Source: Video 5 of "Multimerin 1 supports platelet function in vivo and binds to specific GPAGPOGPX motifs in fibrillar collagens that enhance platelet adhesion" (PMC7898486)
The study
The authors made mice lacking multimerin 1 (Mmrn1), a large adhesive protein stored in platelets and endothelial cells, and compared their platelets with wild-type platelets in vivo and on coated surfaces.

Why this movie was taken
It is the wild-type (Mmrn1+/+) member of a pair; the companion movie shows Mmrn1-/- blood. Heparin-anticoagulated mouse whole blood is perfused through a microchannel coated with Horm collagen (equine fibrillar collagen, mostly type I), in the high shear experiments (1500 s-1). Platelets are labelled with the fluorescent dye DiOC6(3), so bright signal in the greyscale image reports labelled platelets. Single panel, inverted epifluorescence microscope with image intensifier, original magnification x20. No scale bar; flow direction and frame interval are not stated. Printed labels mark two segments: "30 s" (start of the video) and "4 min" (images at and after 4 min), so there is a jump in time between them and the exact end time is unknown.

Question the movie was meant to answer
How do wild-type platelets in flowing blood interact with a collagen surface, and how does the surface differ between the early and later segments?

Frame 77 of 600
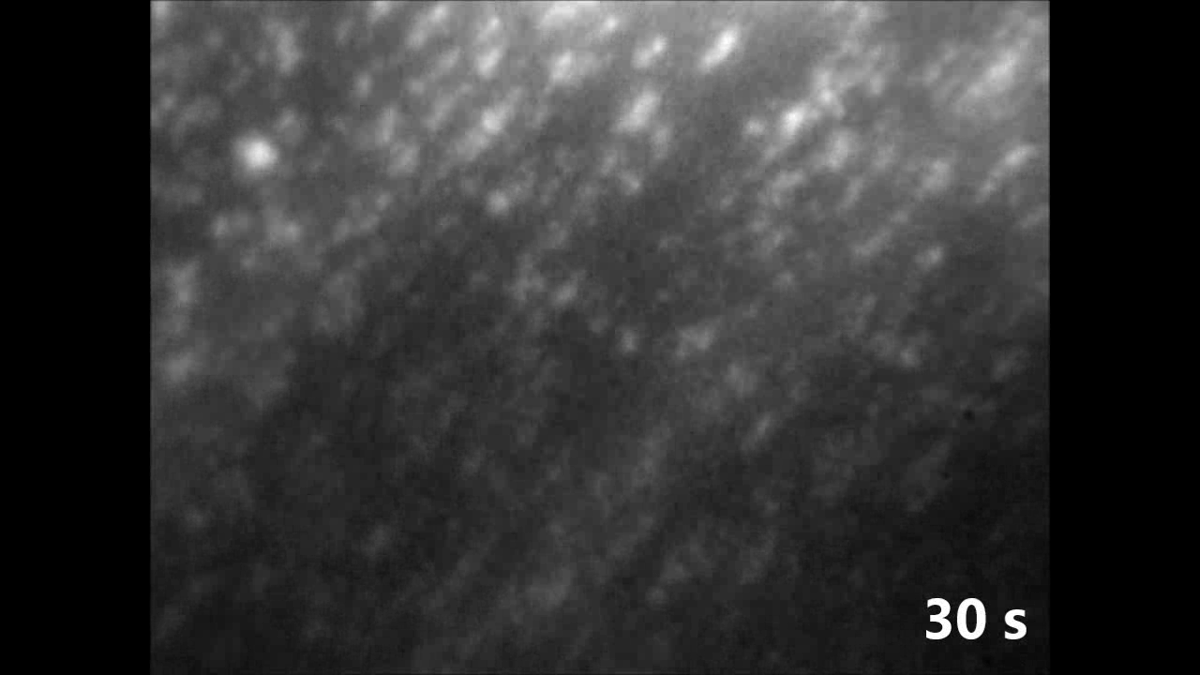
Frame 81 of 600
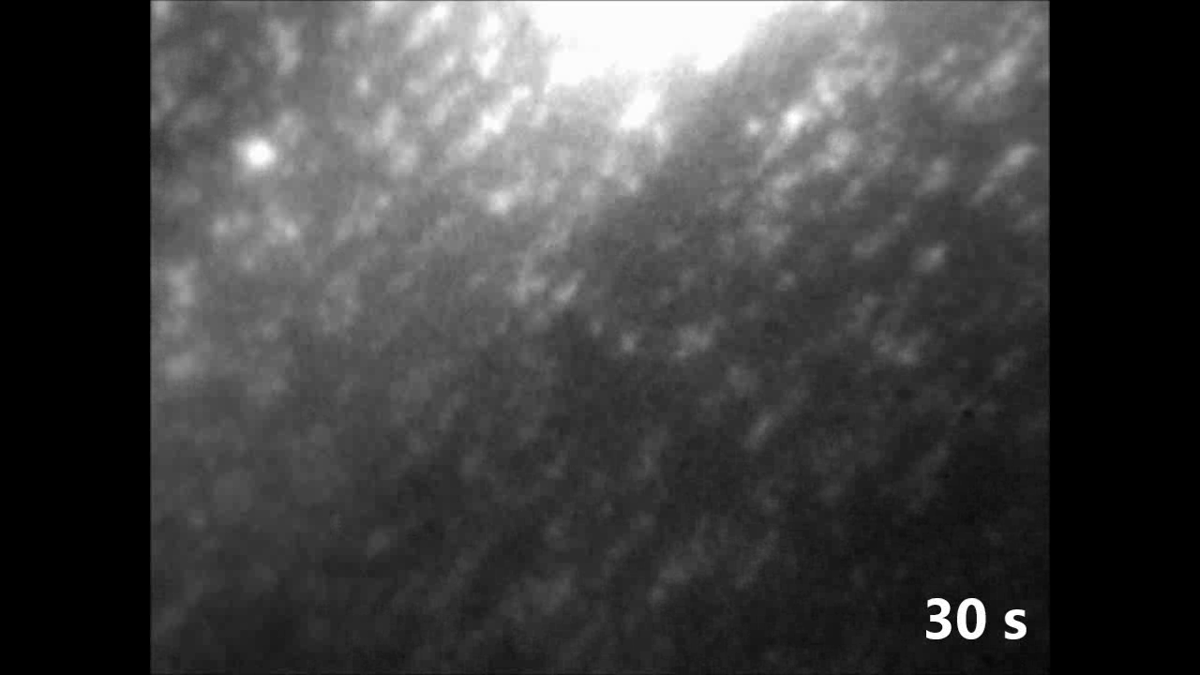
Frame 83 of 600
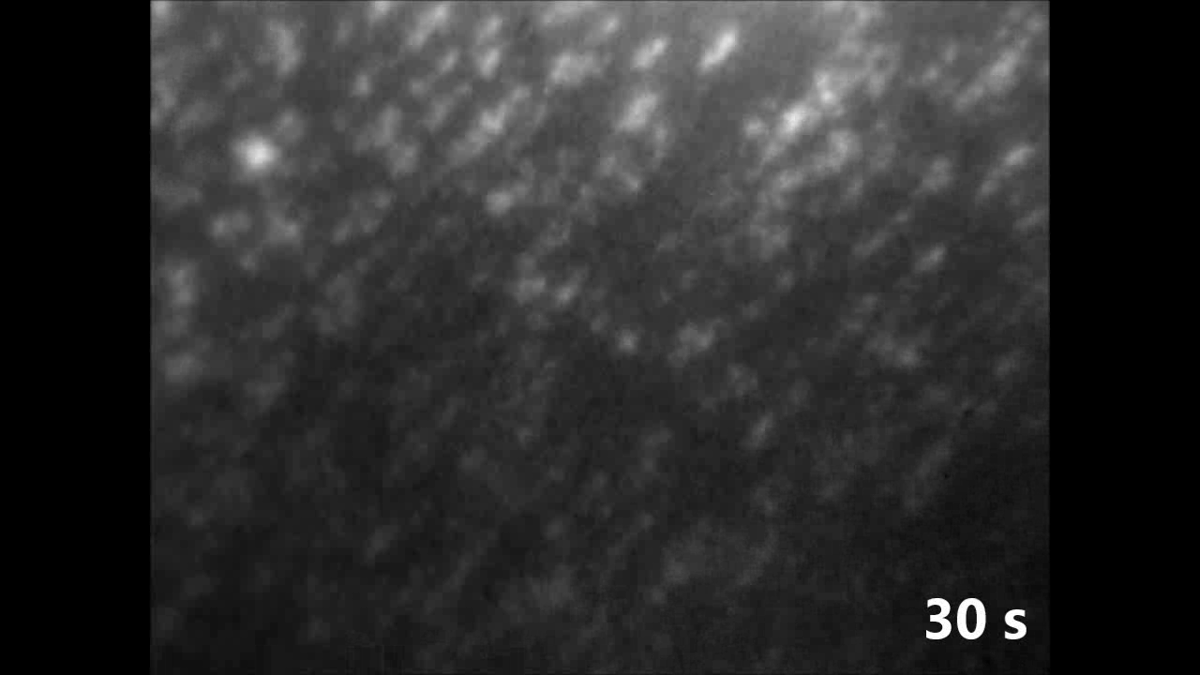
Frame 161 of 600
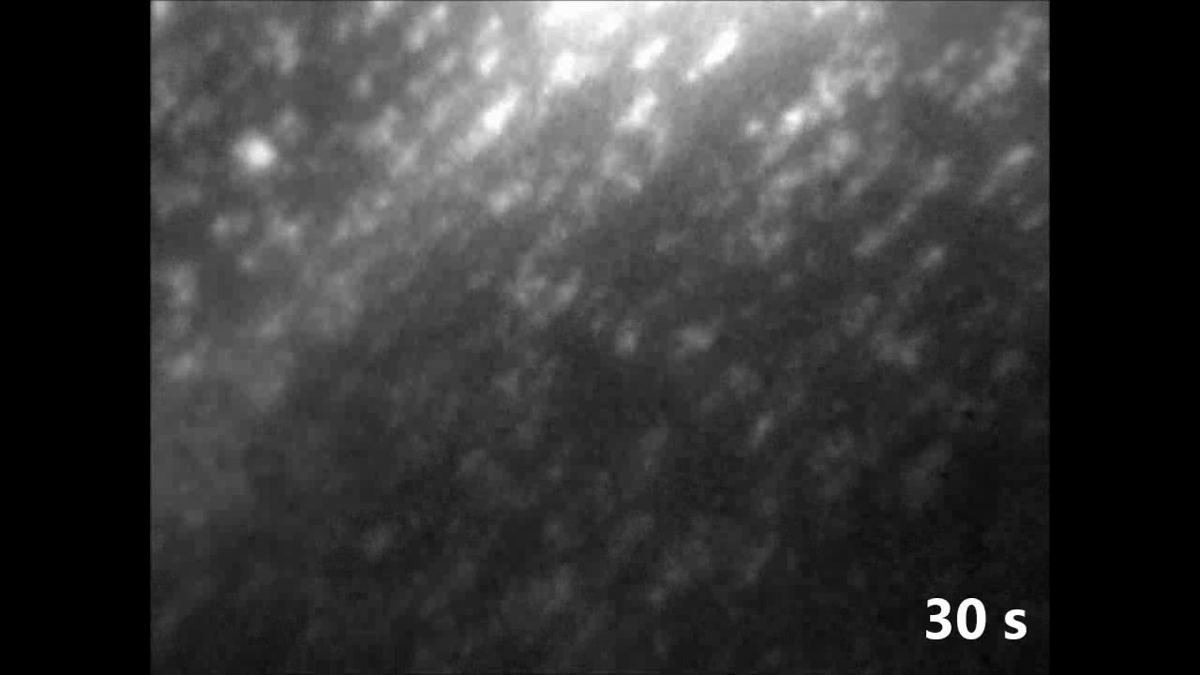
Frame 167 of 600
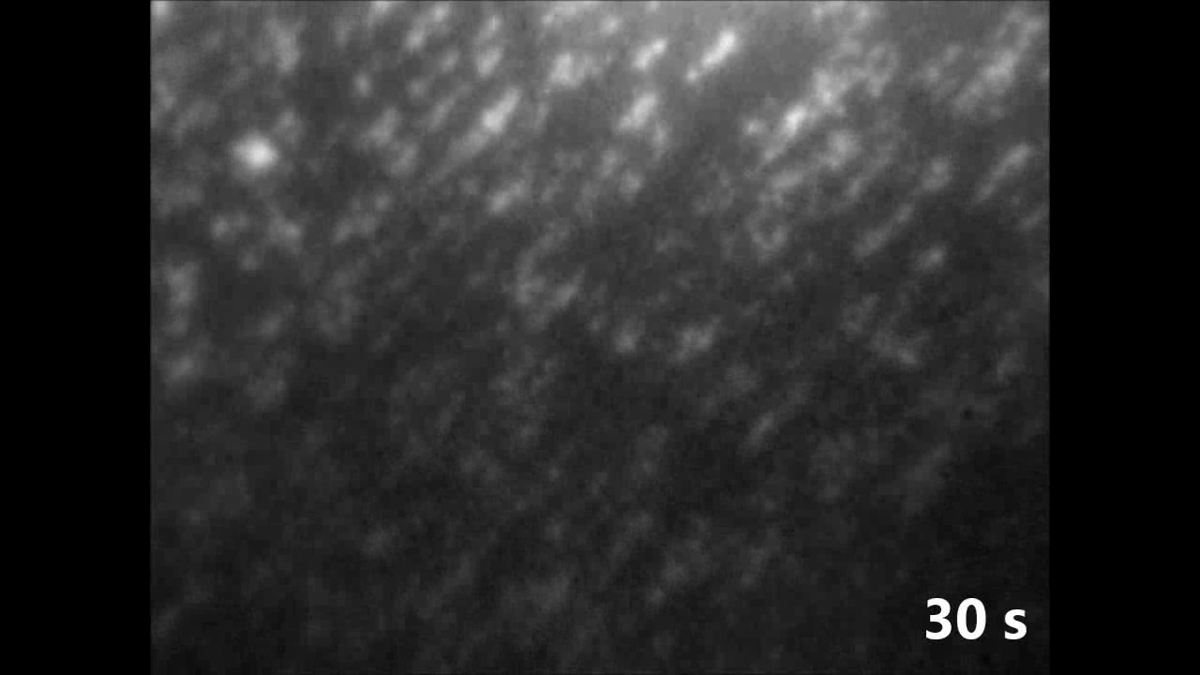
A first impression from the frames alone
Newly caught platelets creep about one spot-width along the shared axis, then lock. Seen: three compact spots move the same way, away from the best-lit edge, and then stay put. One appears at a cluster tail near frame 134 and stops by about frame 158. One settles against a cluster before frame 161. One crosses the small ring from about frame 181 and holds its rim by frame 241. Almost all their neighbours stay still. Known: GPIb-VWF supports translocation, while GPVI and integrins support arrest. Inference: the creep distance may measure how quickly a platelet on collagen activates. If released multimerin 1 helps arrest, creep should be longer in the knockout.

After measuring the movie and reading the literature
Some newly caught platelets slide, then stop
In one normal-blood movie, 20 of 40 newly arrived platelet spots moved a short way in one direction along the collagen surface and none moved the opposite way; the same occurred without multimerin 1 (7 of 15), and what causes the slide was not tested.

The mechanism cannot be tested here: no receptor was blocked, frame interval, scale and flow direction are not stated, and there is one movie per genotype.

What is seen is that some newly caught platelets do not stay where they first appear. In the wild-type 30 s segment, 20 of 40 held arrivals moved more than 4 px along the texture axis in one direction and none moved that far the other way. The other 20 did not clearly move. Established spots scattered evenly (9 and 11 of 122), and 7 of 257 static spots inserted by computer passed the same threshold. Drift was at most about 0.4 px. The settled spots are about 13 px wide, so the median shift of 4 px is under one width, and only 12 of 40 moved over 10 px.

The first reader's three examples do not all stand. The ring spot moves 23 px and is fitted better by one moving body. The cluster-tail spot moves visibly, but its fit does not decide. The third is fitted better by two fixed spots, so it is probably a second landing. Over all movers above 6 px, 10 of 17 in wild type favour a moving spot and 4 favour two fixed spots; in the knockout 3 of 6 and none. Some arrivals also shift across the axis (15 of 40 beyond 4 px).

In the knockout movie 7 of 15 arrivals moved, all the same way. At 4 min there were few arrivals: 6 of 7 in wild type moved that way and one the other; none of 3 in the knockout moved.

The most likely cause, by inference, is ordinary slipping on GPIb-VWF before GPVI and integrins hold, a sequence already stated for collagen (PMC12960359). Translocation is a standard measurement on VWF at this shear (PMC4503960), and rolling and tether stretching are measured in mouse platelets (PMC12335590). A stretching leash remains possible: exponential slowing is clear in 5 of 17 wild-type movers, constant speed in 2, and 10 do not decide.

Longer creep without multimerin 1 was not found (2.1 against 4.0 px, P = 0.81), but power for a doubling was only 0.45, so the idea is neither supported nor excluded. The source text, Figures 3 and 8 and the whole supplement text contain no creep measurement. What is new is limited to counts from two movies; the behaviour itself is expected.

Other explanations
1. A leash stretches (membrane tether, VWF strand or loose collagen fibre) from a fixed anchor. For: smooth slowing in the clearest kymographs; exponential slowing fits clearly better in 5 of 17 wild-type and 2 of 6 knockout movers. Against: constant speed then stop is clearly better in 2 of 17 and 2 of 6, and the rest (10 of 17, 2 of 6) do not decide. Probability 0.3; it can coexist with slipping.
2. Separate platelets landing or lighting in sequence. It is the better fit for 4 of 17 wild-type movers > 6 px, including spot 2, and 0 of 6 knockout movers. It does not explain the 13 of 23 movers where a moving spot fits better. As the main cause 0.1; as a minority contribution, likely.
3. Small aggregates sliding, in place of single platelets: not resolved at this magnification; it changes what moves, not that it moves.
4. Drift, jitter or tracker bias as the main cause: drift up to 0.4 px, symmetric established spots, 7 of 257 static inserts over +4 px against 20 of 40 arrivals. Static inserts do show a slight forward excess (7 against 1), far too small. Probability 0.02.

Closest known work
Nearest opened: PMC4503960. Human blood on VWF at 1500 s-1; platelets are tracked and those travelling more than 1.5 average radii counted as translocating. Same: short displacement at the same shear as a measured variable. Differs: VWF not collagen, human, ageing.

PMC12335590 (opened): mouse blood at 1500 s-1, rolling velocity on VWF and tether extension and retraction; thrombi on type I collagen. Same: describes both candidate mechanisms. Differs: MICAL1; the motion was measured on VWF.

PMC12960359 (opened): collagen and VWF at about 500 s-1; states that GPIb-VWF slows platelets before GPVI and alpha2beta1 stabilise them. Differs: no creep distance per platelet on collagen in the passages read.

PMC5175582: search abstract only; MMRN1 binding to VWF. PMC1895218, PMC300872 and PMC1895848 were unavailable, so older collagen work was not tested.

Left as new: only the counts and distances for mouse platelets on Horm collagen with and without Mmrn1, from one movie each.

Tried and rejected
Drift, jitter and tracker bias as the main cause. Upstream-extended tracks: they gave longer displacements and 17 of 24 exponential fits, but the search was biased in that direction, so neither figure is used. My earlier wording "mostly slowing" was too wide and is dropped: 5 of 17. My earlier statement that sequential lighting was about 0.03 likely is withdrawn after the direct test. A micrometre scale is dropped: none is stated. The knockout channel wall as a stage marker is not usable, since it runs roughly parallel to the slow shift of all clusters. Reversed knockout movie: 10 detections, 4 held, 3 of them moving the mirror-image way, as expected if some spots slide before leaving; not pursued. Saturating flares may hide events.

